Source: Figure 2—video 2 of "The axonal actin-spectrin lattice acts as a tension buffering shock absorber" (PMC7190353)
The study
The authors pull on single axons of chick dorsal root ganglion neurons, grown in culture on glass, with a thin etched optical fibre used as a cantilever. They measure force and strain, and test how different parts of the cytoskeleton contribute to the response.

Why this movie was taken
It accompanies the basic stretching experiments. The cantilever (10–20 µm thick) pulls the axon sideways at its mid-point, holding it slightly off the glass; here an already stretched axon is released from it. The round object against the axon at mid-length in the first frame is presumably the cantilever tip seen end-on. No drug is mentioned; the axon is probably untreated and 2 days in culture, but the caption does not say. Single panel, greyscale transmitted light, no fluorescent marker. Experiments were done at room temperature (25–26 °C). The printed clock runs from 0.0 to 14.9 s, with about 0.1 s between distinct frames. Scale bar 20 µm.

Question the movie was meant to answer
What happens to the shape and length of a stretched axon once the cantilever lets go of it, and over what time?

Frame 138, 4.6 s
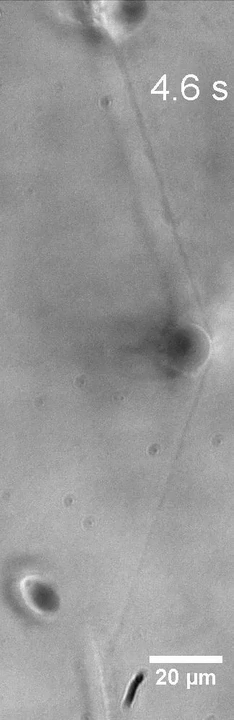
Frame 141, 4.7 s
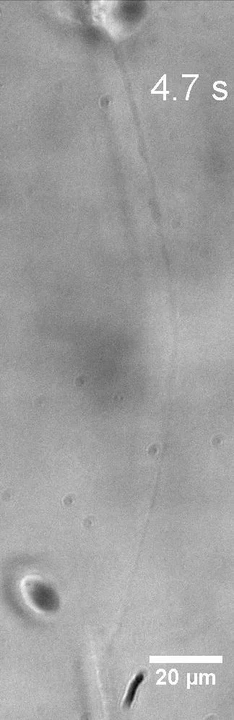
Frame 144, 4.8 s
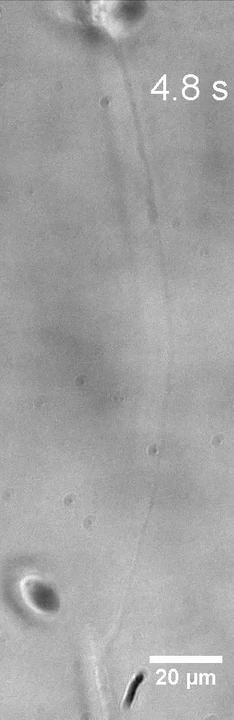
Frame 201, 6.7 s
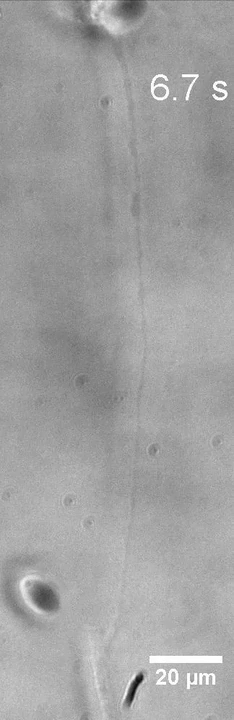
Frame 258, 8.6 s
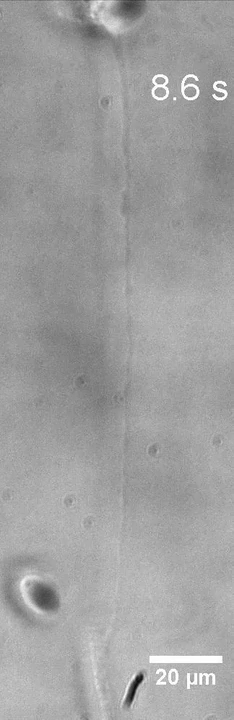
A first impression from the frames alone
The cell-body third of the axon may shorten about twice as much as the axon as a whole. Seen: the larger thickening moves about 4 µm toward the cell body over the recovery, most of it in the first fast step, while the cell body itself retreats only about 1.3 µm. Geometry: in the tilted limb this segment spans roughly 52 µm of path. If it had only straightened without shortening, the thickening should have moved about 2 µm away from the cell body. It moved toward it, which implies roughly 5 µm of local shortening, near 10%, against about 4% for the whole axon. The rest of the axon would then recover only 1-2%. Inference: strain and its fast recovery are uneven along the axon, concentrated near the cell body, even though two limbs of similar length were pulled. Possible causes are regional differences in the spectrin-actin skeleton or in microtubule overlap, a limb already softened, or axon hidden under the cell body. An average strain from the outline would miss this. All values are by-eye estimates.

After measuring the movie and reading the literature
Twofold extra shortening near cell body not upheld
In the one released nerve fibre filmed, the third next to the cell body shortened 1.2 to 1.5 times as much as the whole fibre, not twice as much; the excess lies in its first 20 µm, beside a cell body that itself springs back about 2 µm.

A stretched sensory axon is released from a glass fibre and straightens over seconds. The first reader tracked a swelling a third of the way along and inferred about 10% shortening beside the cell body, against 4% overall.

The two-fold figure does not hold. In the image the swelling moves 2.3 µm toward the cell body, not 4, and the cell body retreats 1.6-2.4 µm, not 1.3, while a fixed particle stays within 0.2 px. Most of the swelling's motion follows the first fast step.

A smaller difference survives in this one axon. The swelling is the same object throughout, and simple straightening would have moved it 2.3 µm the other way. Taking the cell body as origin, the cell-body third shortens 4.3-6.0%, the whole axon 3.6-4.1% and the remainder 3.3%: a ratio of 1.2-1.5 to the whole. The spread comes from whether the nucleus or the edge of the cell body is used.

The excess is not spread over the third. It sits in the first 20 µm (5-12%); the next stretch shortens only 0.5-1.5%, less than the 2.8-3.3% beyond the swelling. These values depend on one faint mark, and extreme settings widen them to as much as 15% and -2 to +3%. Two other marks disagree with a simple pattern. I therefore withdraw my earlier view that the shaft recoils evenly.

A yielding junction is the likeliest cause: the front of the cell body moves more than its nucleus, so it deforms, and Methods call cell bodies poorly adherent. This is inference. No mark shows the true base of the axon, nothing labels the cytoskeleton, and height is unknown.

The paper's other movie counts partly against this. In the one axon being pulled, the cell-body limb again lengthens more than average, but the part next to the cell body and the part after it lengthen alike, about 11% each once cell-body motion is removed. There the fibre drifts toward the far end, so an oblique pull with friction may load the limbs unequally.

The paper reports one strain per axon and no local map in what I read. Its Methods say recordings with a moving soma were discarded, and its reporting form says none were excluded. In this example the retreat equals about a fifth to a quarter of the outline's 31 px recovery. That attachment is not rigid is already recognised for stretched axons (PMC6811664). Left as new are the numbers, from one axon.

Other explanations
1. Oblique pull or friction at the fibre loads the limbs unequally. For: in video 1 the cantilever drifts about 27 px toward the lower end, and mid-protocol a mark just past it moves 19 px along the path while total path grows about 17.5 px, so nearly all strain is on the cell-body side. Against: here the segment next to the excess shortens least (0.5-1.5%), and the pulling phase is not shown. 0.2.

2. Regional difference in the axon cytoskeleton. For: shortening of neighbouring stretches differs (5-12, 0.5-1.5, about 3%). Against: nothing in the movie marks the cytoskeleton; the difference is not a trend over the third named. Not excluded. 0.12.

3. Tracking error at the faint first mark. For: setting-dependent shifts of 14-18 px. Against: pre-release null is 0 px and the mark is continuous after release. It would remove the concentration in the first 20 µm, not the 1.2-1.5 ratio. 0.1.

4. Height. A uniform 5 µm lift over 90 µm is about 0.15% (assumed height, geometry); local tilt at the cell body is unmeasured. 0.03.

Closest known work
Nearest: PMC7190353 (source, opened): same movie and the general warning that cell bodies move; it gives no local strain or retreat value in the passages read. Left as new: the size of the retreat and the segment values, in one axon.
PMC6811664 (opened): axons on a stretched membrane strain less than the membrane because attachment is not rigid. Same kind of end or attachment slip; differs in being one strain per axon on adherent axons.
PMC5544698 (opened): tracks docked mitochondria and phase-dense material along chick sensory axons; array close to the cell body stationary. Same marker approach; slow growth, not recoil.
Other search hits were read only as abstracts. Older work on uneven strain in stretched axons is a memory, not found and not tested.

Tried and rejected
My first report said the shaft recoils evenly at about 3% and that cell-body retreat explains most of the two-fold difference. The wider setting test does not support the first. The second was too strong: the reader's 10% falls because both the thickening's image motion (2.3 not 4 µm) and the retreat (1.6-2.4 not 1.3 µm) were misjudged.
Unconstrained cell-body registration, 2.5 px, was replaced by bounded registration and edges. The trace in the last attached image failed and was replaced. Contact geometry was checked with two fitted lines: 612.84 v 612.8 px. Marks at s=223, 268 and 421 and the lowest mark were not used for conclusions. Most lower-limb marks in video 1 were ambiguous.

